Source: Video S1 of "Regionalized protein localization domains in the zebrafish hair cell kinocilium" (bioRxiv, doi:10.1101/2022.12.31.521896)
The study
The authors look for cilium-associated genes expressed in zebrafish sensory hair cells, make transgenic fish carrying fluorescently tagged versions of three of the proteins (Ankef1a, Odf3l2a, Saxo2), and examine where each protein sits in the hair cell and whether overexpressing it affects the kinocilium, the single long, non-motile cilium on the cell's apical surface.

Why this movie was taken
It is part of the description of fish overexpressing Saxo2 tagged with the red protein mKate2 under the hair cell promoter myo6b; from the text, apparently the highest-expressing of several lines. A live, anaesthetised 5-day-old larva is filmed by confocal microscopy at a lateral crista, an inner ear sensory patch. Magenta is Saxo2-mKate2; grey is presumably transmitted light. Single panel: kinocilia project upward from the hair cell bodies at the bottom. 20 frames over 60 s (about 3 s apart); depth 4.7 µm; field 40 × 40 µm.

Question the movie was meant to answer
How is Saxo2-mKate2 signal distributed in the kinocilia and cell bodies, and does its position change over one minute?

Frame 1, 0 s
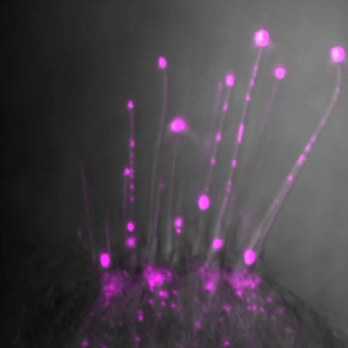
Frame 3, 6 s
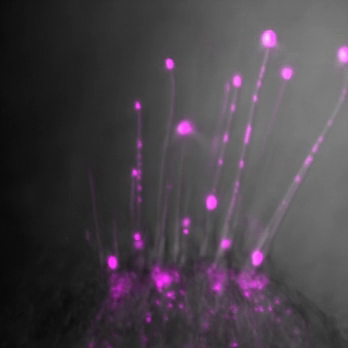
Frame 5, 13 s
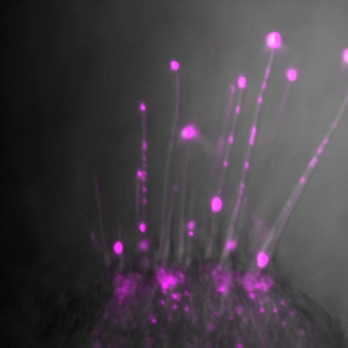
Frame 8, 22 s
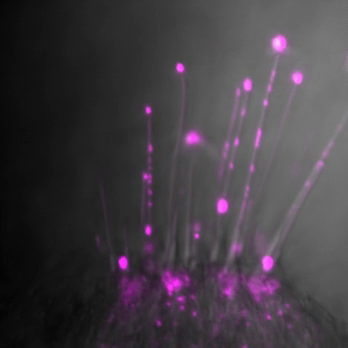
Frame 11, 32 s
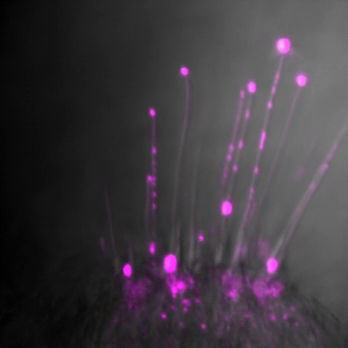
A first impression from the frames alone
Two-level shuttle with a sharp upper stop and a loose lower one. Relative to its kinocilium's tip, this deposit returns to almost the same upper level each time (scatter about 0.3 µm by eye) at 0, 9, 13, 19, 22, 28, 47, 54 and 57 s. Its lower positions spread over about 1 µm. The levels are about 2 µm apart and few frames fall between. A precise upper stop suggests a defined structure or binding site; the broad lower level suggests a soft trap. The upper stop lies about 3 µm below the lowest visible fixed bead, so the bead is not itself the barrier. A structural boundary within the proximal kinocilium, such as the top of bundle attachments, is one guess. Switching direction of attached motors could also give repeated excursions.

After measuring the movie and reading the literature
Tagged protein clump hops between two cilium heights
In one sensory cilium of one zebrafish ear, a clump of an overproduced protein was always found near one of two heights about 1.9 µm apart and changed height 11 times in a minute, but the upper stop was not shown to be sharper than the lower one, and what drives or stops it is untested.

What moves the clump, and what stops it, could not be tested: that needs faster imaging, motor inhibition, a bundle marker and more larvae. Everything below rests on one clump in one kinocilium of one fish.

Kinocilia of the strongest Saxo2-mKate2 line carry rows of mostly fixed clumps. One near the base of a kinocilium at the left moves up and down. The first reader saw a sharp upper stop and a loose lower one.

The two levels are real in the track. Relative to its kinocilium's tip the clump is at 13.81 µm in 9 frames and 15.68 µm in 11, with 0 of 20 frames in the 1.13 µm between. Beads fixed on the same cilium scatter by 0.03 µm and do not follow it, so drift and bending are not the cause. The gap is unlikely under a uniform spread by frame (p=0.0008) or by visit (p=0.002), though these tests were chosen afterwards. From frame 9 it behaves as one object: when it is up the lower site is dim, and brightness falls smoothly at either level. Earlier, a second, fading stationary spot overlaps the lower level, which makes frames 2, 3 and 6 less secure.

The asymmetry is not supported. By frame the upper positions look tighter, but two of the lower frames directly precede an ascent; without them the difference is not significant, and over six visits each the scatter is 0.18 and 0.17 µm. Upper positions vary five times more than the fixed beads. No precise binding site is needed.

My first thought was ordinary motor transport. The test went against it. At the average speeds of transport trains in zebrafish crista cilia (0.68 µm/s outward, 1.55 inward), a simulated shuttle would have been caught between the levels in three or more frames on average, and leaves the gap empty in at most 2% of runs. Faster crossings with rests of 1-3 s fit better, though still modestly. Switches are as frequent as in a shuffled record, so rest times are unresolved. I favour two broad resting zones with quick crossings, cause unknown (about 55%); average-speed transport gets about 15%, a stop set by the hair bundle about 10%. Neighbouring bundles reach similar heights, but this cell's is not visible.

The authors already report that puncta move both ways and point to this one; the figures opened are static. The levels and switch count are the only addition. Reversals without fixed stops are known for single motors in worm cilia. Clumping may be an overexpression artefact, as the authors suggest. A neighbouring clump makes one excursion in 20 frames; no other movie exists to repeat it.

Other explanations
1. Ordinary IFT carrying the clump at average speed, with reversals anywhere: about 15%. For: frame-to-frame steps of 1.36-2.17 µm are attainable at those speeds; motor reversals are known. Against: the empty gap. Motors running faster than average, or alternating with snap-back, stay open within the best account.
2. A structure, such as the top of the stereocilia or kinocilial links, sets the upper stop: about 10%. For: neighbouring bundles taper at roughly these heights (a check image). Against: stop 5x broader than error; this cell's bundle is not resolved. Untested.
3. Two different clumps alternating in focus: about 5%. Against in frames 9-20: exclusion and shared brightness decline. A real second spot exists in frames 1-10 but fades steadily instead of alternating.
4. Free confined diffusion between two walls: about 5%. Reflected random walks give such a gap in about 1% or less, and with 10 or more switches in 0.1% or less. Diffusion in a double well is not excluded and falls under the best account.
5. Twitch, stage drift, bending: excluded by fixed beads; drift at switches 0.26 vs 0.22 µm, p=0.54.
6. Projection timing (slices taken at different times): adds position error, does not readily create two levels (inference); no slice data to test it.
7. Clump formation itself is an overexpression or tag artefact: likely, as the authors suggest; compatible with all of the above.

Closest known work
Nearest: PMC10299642 (published source; opened at passages). Same movie; reports bidirectional motion of these puncta. Left as new: the two levels, the empty gap and the switch count, in one clump.
PMC11643619 (opened at passages): IFT88-GFP particles move both ways in zebrafish crista cilia at mean 0.68 and 1.55 µm/s. Same organ; differs in being IFT particles, not a confined clump. Those mean speeds do not fit the empty gap here.
PMC5331336 (opened at passages): single IFT-dynein in C. elegans pauses and switches direction, with no anterograde-to-retrograde hotspot. Shows reversals need no fixed stop; differs in organism and cargo.
PMC3679542 (opened at passages): Chlamydomonas IFT moves membrane-bound beads both ways; short-range (<0.5 µm) bidirectional gliding in a dynein-1b mutant. Different cargo and scale.
PMC3736543 (opened at passages): single ciliary receptors mostly diffuse with short directed runs.
PMC13108966 (opened at passages): whole-kinocilium beating at 5-10 Hz in bullfrog; differs, as beads on this cilium stay fixed.

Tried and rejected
Sharp-versus-loose stops (gone per visit, and without pre-ascent frames). My own first reading, that the steps simply fit ordinary IFT speeds: the simulation came out against it, so it was demoted. Drift, bending and registration (beads, SD 0.03 µm). Two clumps alternating in focus (frames 9-20). Clump on the shorter neighbour, whose shaft is 5-6 px away. Coupling to stage drift (p=0.54) or to the left neighbour clump (p=0.34). Saturation: at most 8 clipped pixels, frames 1-5 only. Regular oscillation: gap p about 0.01 for an arcsine distribution, but aliasing prevents a phase test. Bundle height: own bundle unresolved. One last literature search, on two-position vesicle shuttling, was refused for quota, so the novelty search is incomplete.

